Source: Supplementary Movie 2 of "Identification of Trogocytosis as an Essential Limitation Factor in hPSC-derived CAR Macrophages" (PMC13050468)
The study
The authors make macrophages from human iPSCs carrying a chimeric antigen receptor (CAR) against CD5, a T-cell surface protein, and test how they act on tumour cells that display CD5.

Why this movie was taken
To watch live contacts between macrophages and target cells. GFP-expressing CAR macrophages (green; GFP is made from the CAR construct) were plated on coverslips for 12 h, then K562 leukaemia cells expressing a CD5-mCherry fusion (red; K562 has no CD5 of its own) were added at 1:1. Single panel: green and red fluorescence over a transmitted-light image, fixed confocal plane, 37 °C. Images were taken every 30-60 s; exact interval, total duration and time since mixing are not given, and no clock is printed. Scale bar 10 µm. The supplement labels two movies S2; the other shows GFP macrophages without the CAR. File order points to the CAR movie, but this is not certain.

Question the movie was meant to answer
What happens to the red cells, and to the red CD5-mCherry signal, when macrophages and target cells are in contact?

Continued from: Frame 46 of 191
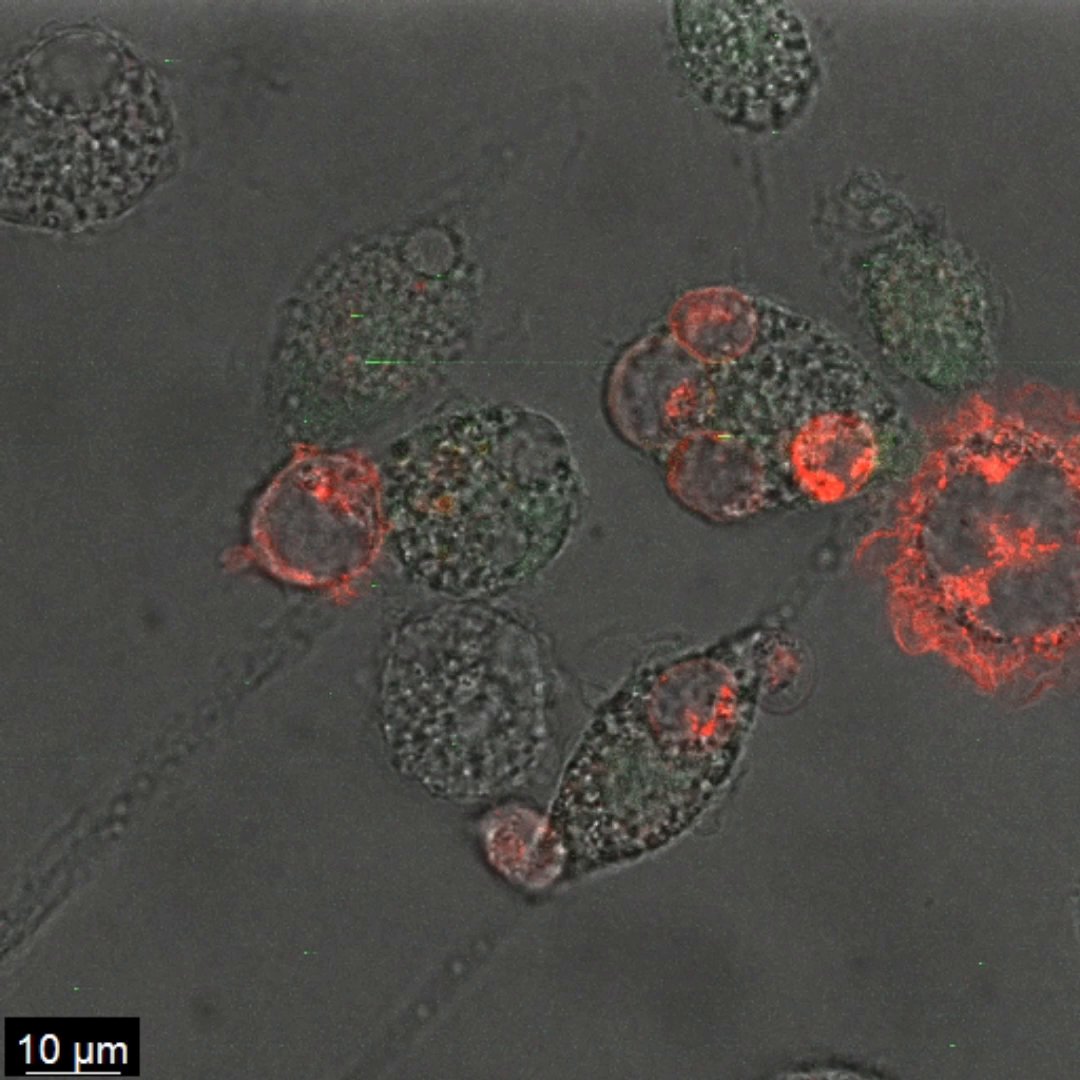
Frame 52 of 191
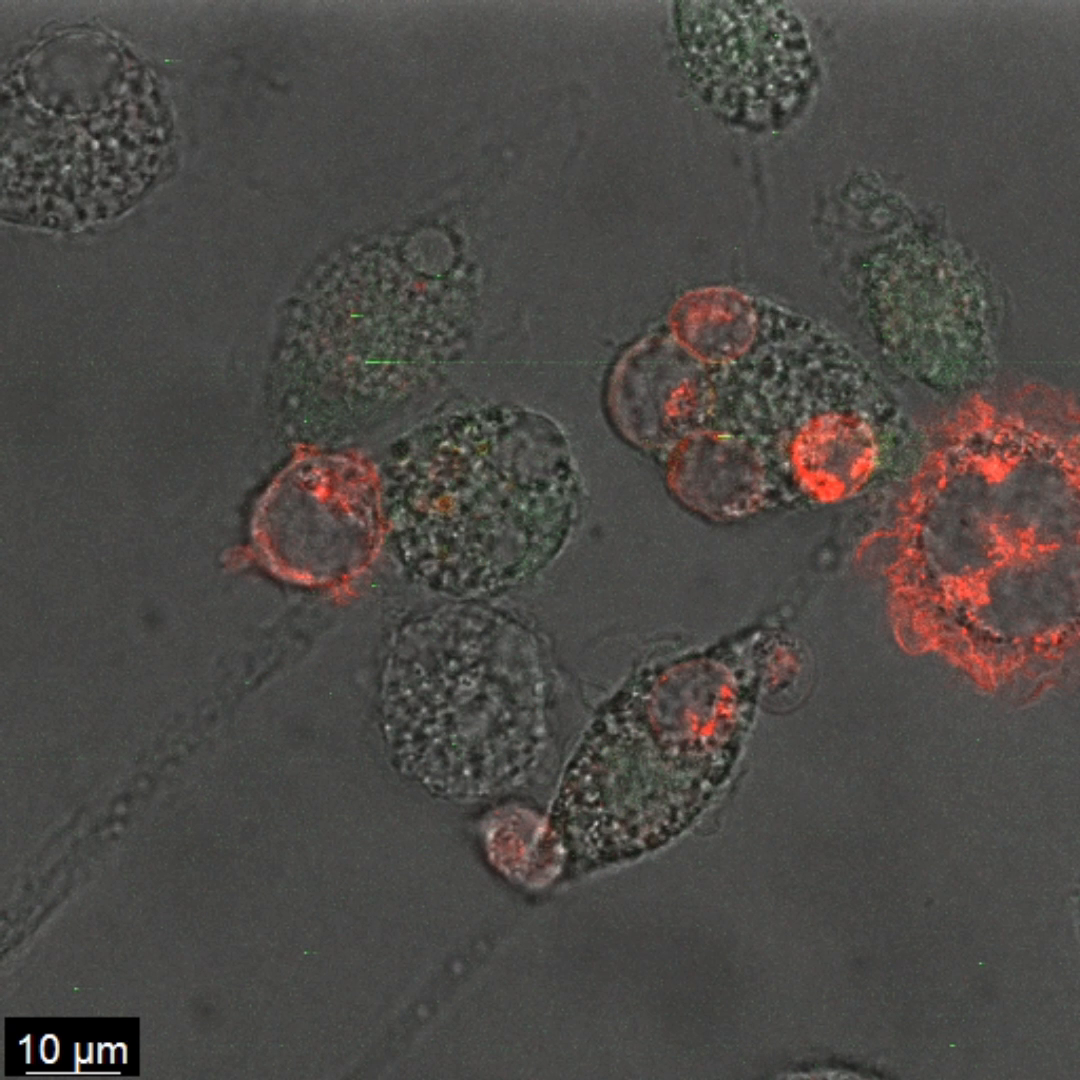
The cells take no new step here: the held and large K562 cells keep every fold and ruffle, and the enclosed and attached bodies keep their CD5-mCherry pattern. This fits a fourth held image, so it is not evidence of stalled uptake or digestion.

The held view does help in reading the mCherry inside the bodies. Both free K562 cells have bright internal patches beside dark, mCherry-free regions that are probably nuclei; the patches are probably Golgi and endosomal stores of the fusion protein. The body inside the lower macrophage and one of the dimmer bodies in the upper macrophage show similar patches within a thin rim. These patches could therefore be the target's own membrane stores, still partly organised, rather than products of digestion. The upper macrophage's brightest body differs from its three dim companions, perhaps because it was taken up later or came from a cell expressing more CD5-mCherry; this image cannot decide between them.

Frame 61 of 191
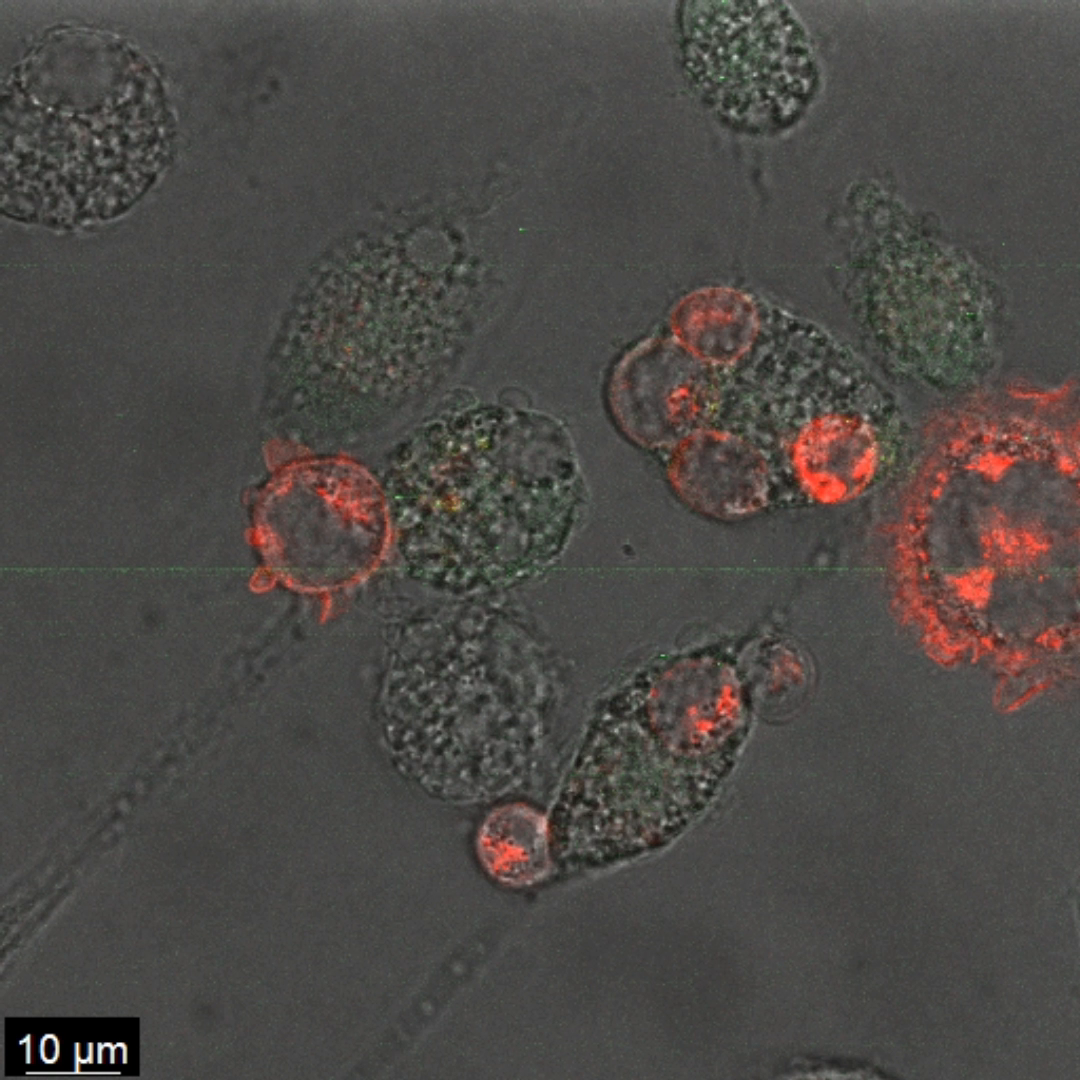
The targets still outside the macrophages keep changing shape, while those already taken up stay nearly constant, and no new engulfment begins. The held K562 cell has rounded up and now carries several small CD5-mCherry-rimmed protrusions, mostly on its free side. Some look bleb-like, so cortical contraction may be adding to actin-driven ruffling. One blunt protrusion meets the macrophage above, but neither neighbour wraps the target or clearly gains mCherry. The large K562 cell has withdrawn its ruffles nearest the macrophages and extended a leaf-like fold elsewhere.

The lower macrophage's two attached bodies diverge. The lower one is rounder, with a sharper rim and brighter mCherry patch; rotation or movement into focus is likelier than new CD5 synthesis within one acquisition step. In the upper one, the pale blister has widened around a fainter core, which strengthens the idea of a dying, swelling target, although focus could contribute.

The upper macrophage's four bodies retain their size and signal, so digestion remains undetected.

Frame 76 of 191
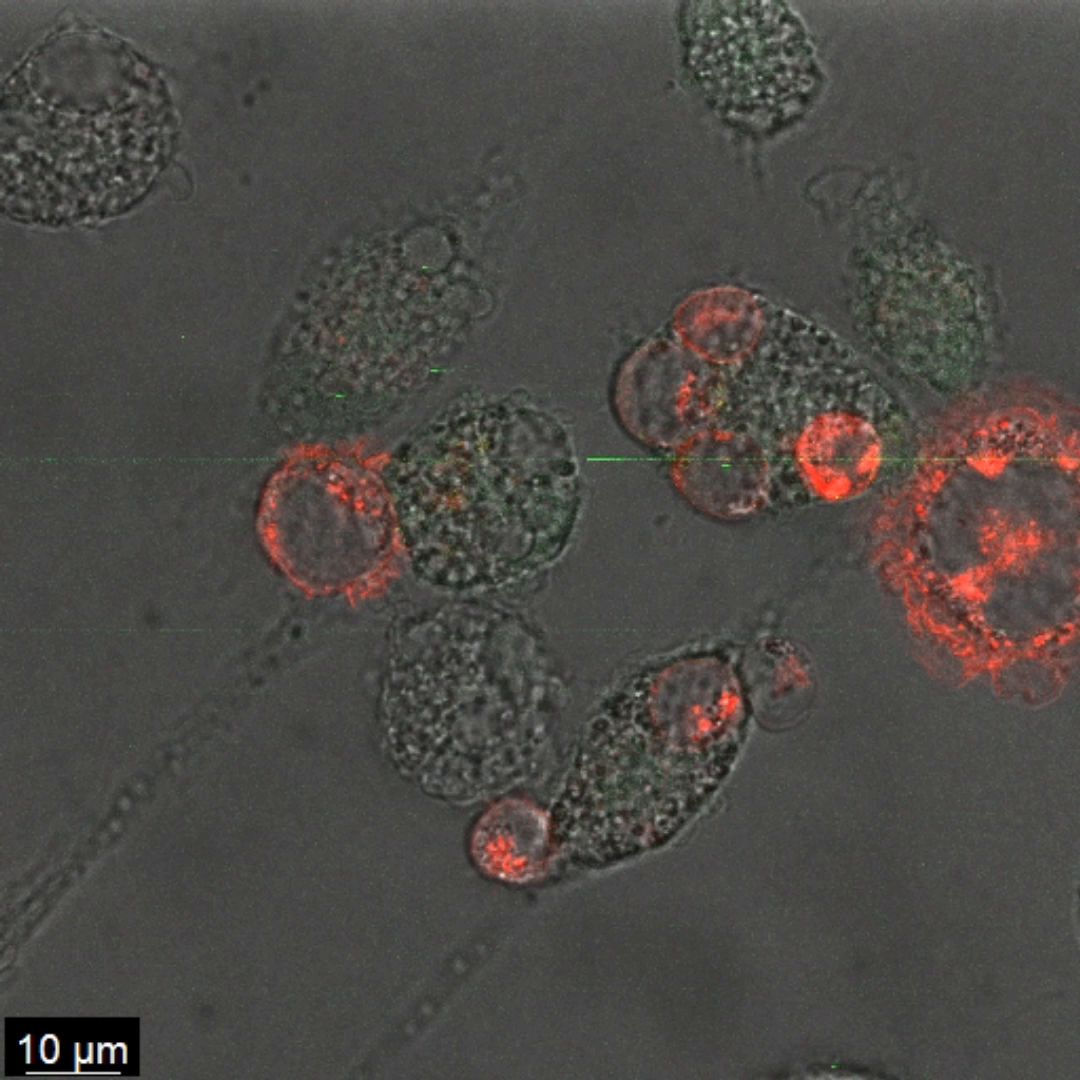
The outside K562 cells are redirecting their protrusions, and no target is newly taken up. The held K562 cell has lost the rimmed protrusions from its free side and now bears short CD5-mCherry-rich spikes and folds, many beside its contact with the puncta-containing macrophage. Receptor engagement could bias target movement there, but earlier protrusions pointed elsewhere, so ordinary actin turnover explains this equally well. The macrophage forms no visible cup and gains no clear mCherry. The large K562 cell has spread a broad, frilly skirt mainly on the side facing the gap between the two loaded macrophages, and its leaf-like fold has become a rounded lobe. The upper-right macrophage extends a thin membrane loop away from it.

In the upper macrophage, the middle dim body's compact mCherry patch has elongated along its inner side, probably through internal movement or slight rotation; all four rims persist. The lower macrophage's upper attached body is now a pale oval with off-centre mCherry and no distinct core, consistent with a swelling, dying target, though tilt could contribute. Digestion remains undetected.

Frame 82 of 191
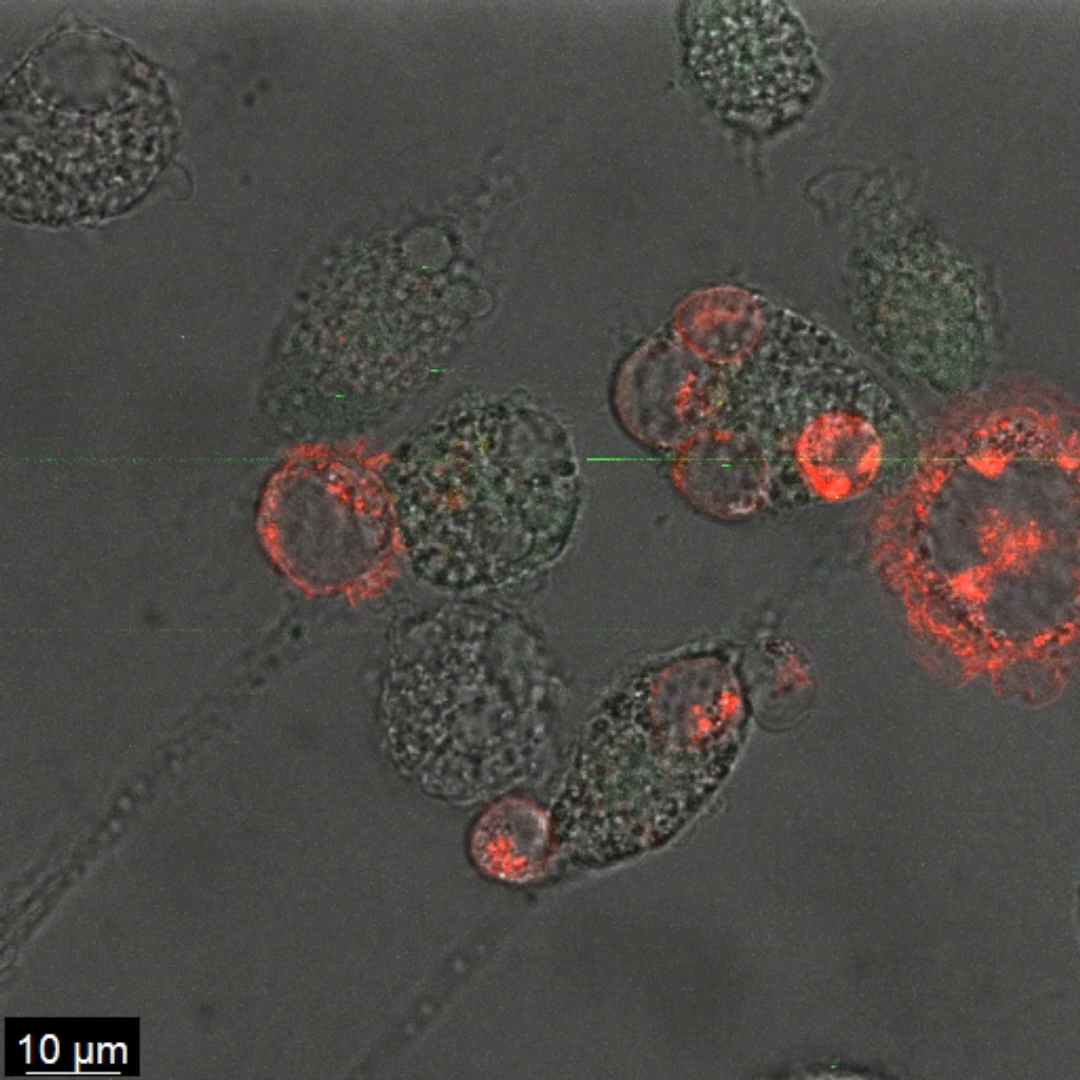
The cells take no visible step here. The outside K562 cells keep every spike and fold, and the CD5-mCherry in the enclosed and attached bodies stays in place, as expected if this is one held image. It says nothing about stalled uptake or digestion.

The still view does allow a size comparison. The held K562 cell is about 14 µm across, whereas the four bodies in the upper macrophage are roughly 9-11 µm, so each has perhaps a quarter to half its volume if this plane cuts near their middles. That is large for trogocytosis, which in other systems usually transfers small membrane pieces. Small or shrunken whole cells, or big fragments of dying cells, are likelier. Three of them bulge the macrophage's edge, and no continuous GFP-positive layer is visible outside them, so full enclosure of those three remains unproven.

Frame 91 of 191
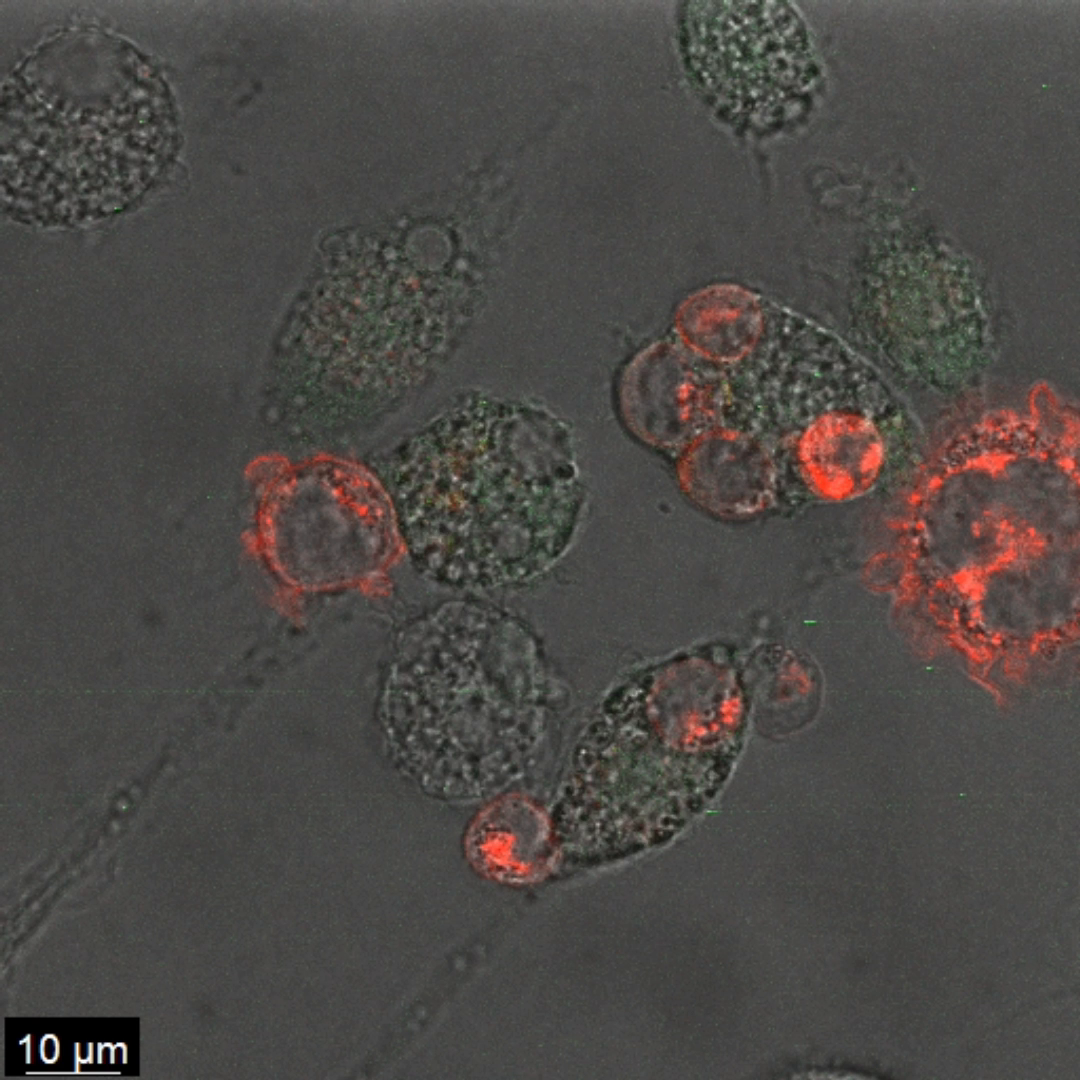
The outside K562 cells again rebuild their surfaces, and neither the held cell nor the large one is taken in. The held cell has lost the CD5-mCherry spikes beside its contact with the puncta-containing macrophage and now carries blunt, folded lobes mainly on its free side. This weakens the earlier idea that receptor engagement was steering protrusions to the contact; ordinary cortical turnover fits better. The contact keeps a thin, smooth rim without a cup. The large cell has withdrawn much of its skirt and put out a finger-like loop and a small lobe.

The macrophages are active too: the upper-right one's membrane loop has collapsed into small folds. The puncta-containing one shows a round mCherry-free vacuole more clearly; it was faintly present before, so it has probably come into focus rather than formed by fresh uptake.

In the lower macrophage's lower attached body, the granular mCherry patch has become a compact crescent, probably through rearrangement or rotation. Its enclosed body's patches have spread along one edge. The upper macrophage's four bodies persist without clear mCherry loss, so digestion remains undetected.

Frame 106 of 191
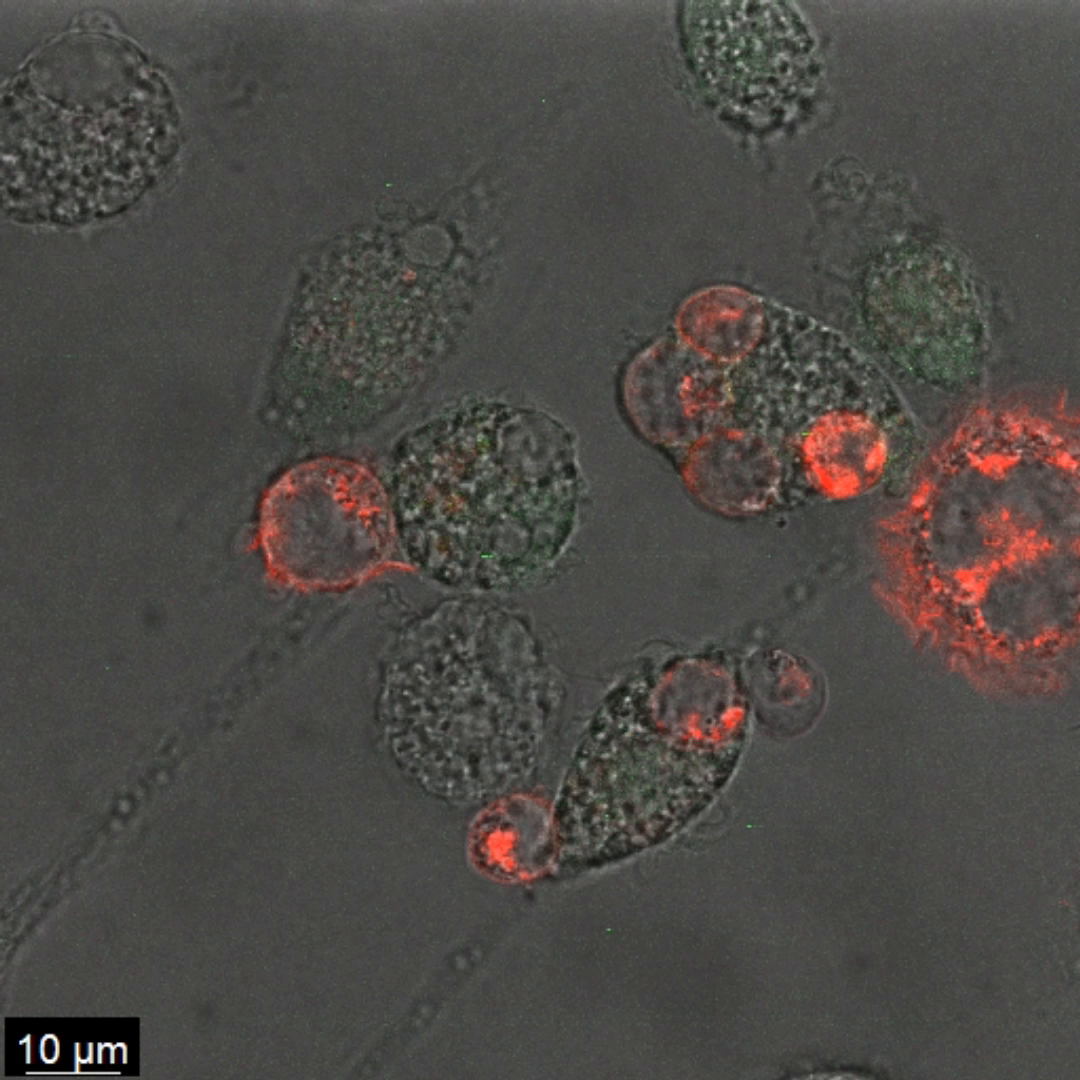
The held K562 cell has pulled in most of its surface folds and become nearly round, and a thin CD5-mCherry-positive strand now runs from the lower edge of its contact along the puncta-containing macrophage. This strand is the nearest thing yet to a nibbling geometry: in trogocytosis, a macrophage can draw target membrane into a tether before cutting it. A filopodium or retraction fibre made by the target would look the same, and no detached piece or new mCherry appears inside the macrophage, so transfer is unproven.

The large K562 cell has replaced its loop and lobe with a fringe of fine spikes, consistent with continued actin turnover.

Inside the lower macrophage, the enclosed body's mCherry patches have gathered into a tighter cluster, and the lower attached body's crescent has compacted. The upper macrophage's four bodies keep their size and signal. A thin band with both GFP and mCherry signal persists beside its middle dim body; it could mark a tight macrophage-target contact or autofluorescence. Digestion remains undetected.

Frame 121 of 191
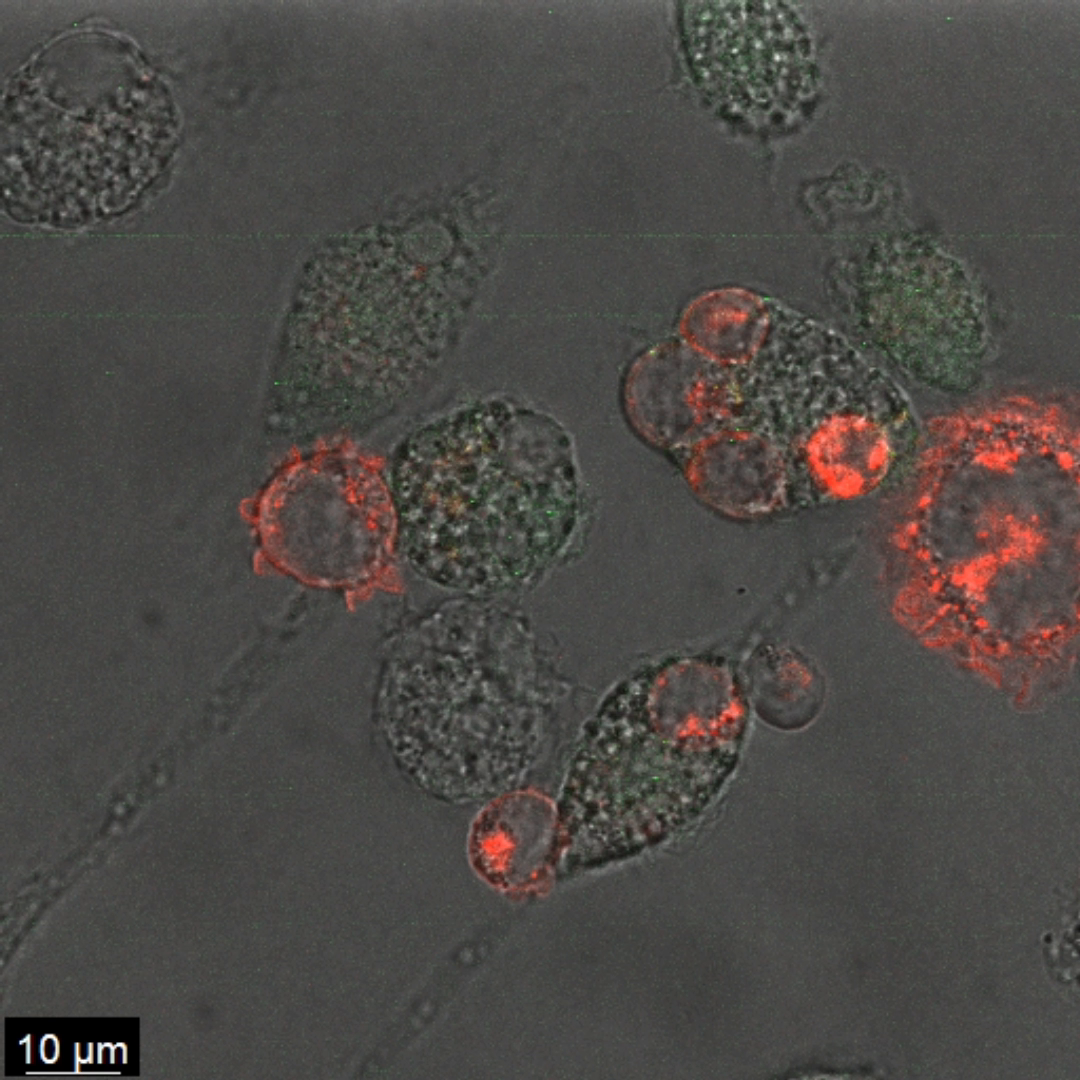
The held K562 cell has lost its tether-like strand, and the puncta-containing macrophage gains no clear CD5-mCherry. If a bite had been taken, a detached mCherry-positive fragment might appear on or in the macrophage; none is visible in this plane. Short, jagged folds now stand near the strand's base and around the target's upper and free sides, so the strand was more likely a protrusion or retraction fibre made and withdrawn by the target. A small transfer out of plane remains possible.

The large K562 cell has replaced its fine spikes with coarser folds and a rounded loop, again probably through actin turnover.

In the lower macrophage's enclosed body, the tight mCherry cluster has spread along one edge, reversing the earlier gathering. Its lower attached body now has small mCherry-positive knobs at the rim, so its surface may still be mobile. The upper attached body's mCherry is fainter, through loss or a focus change. The upper macrophage's four bodies persist, leaving digestion undetected.

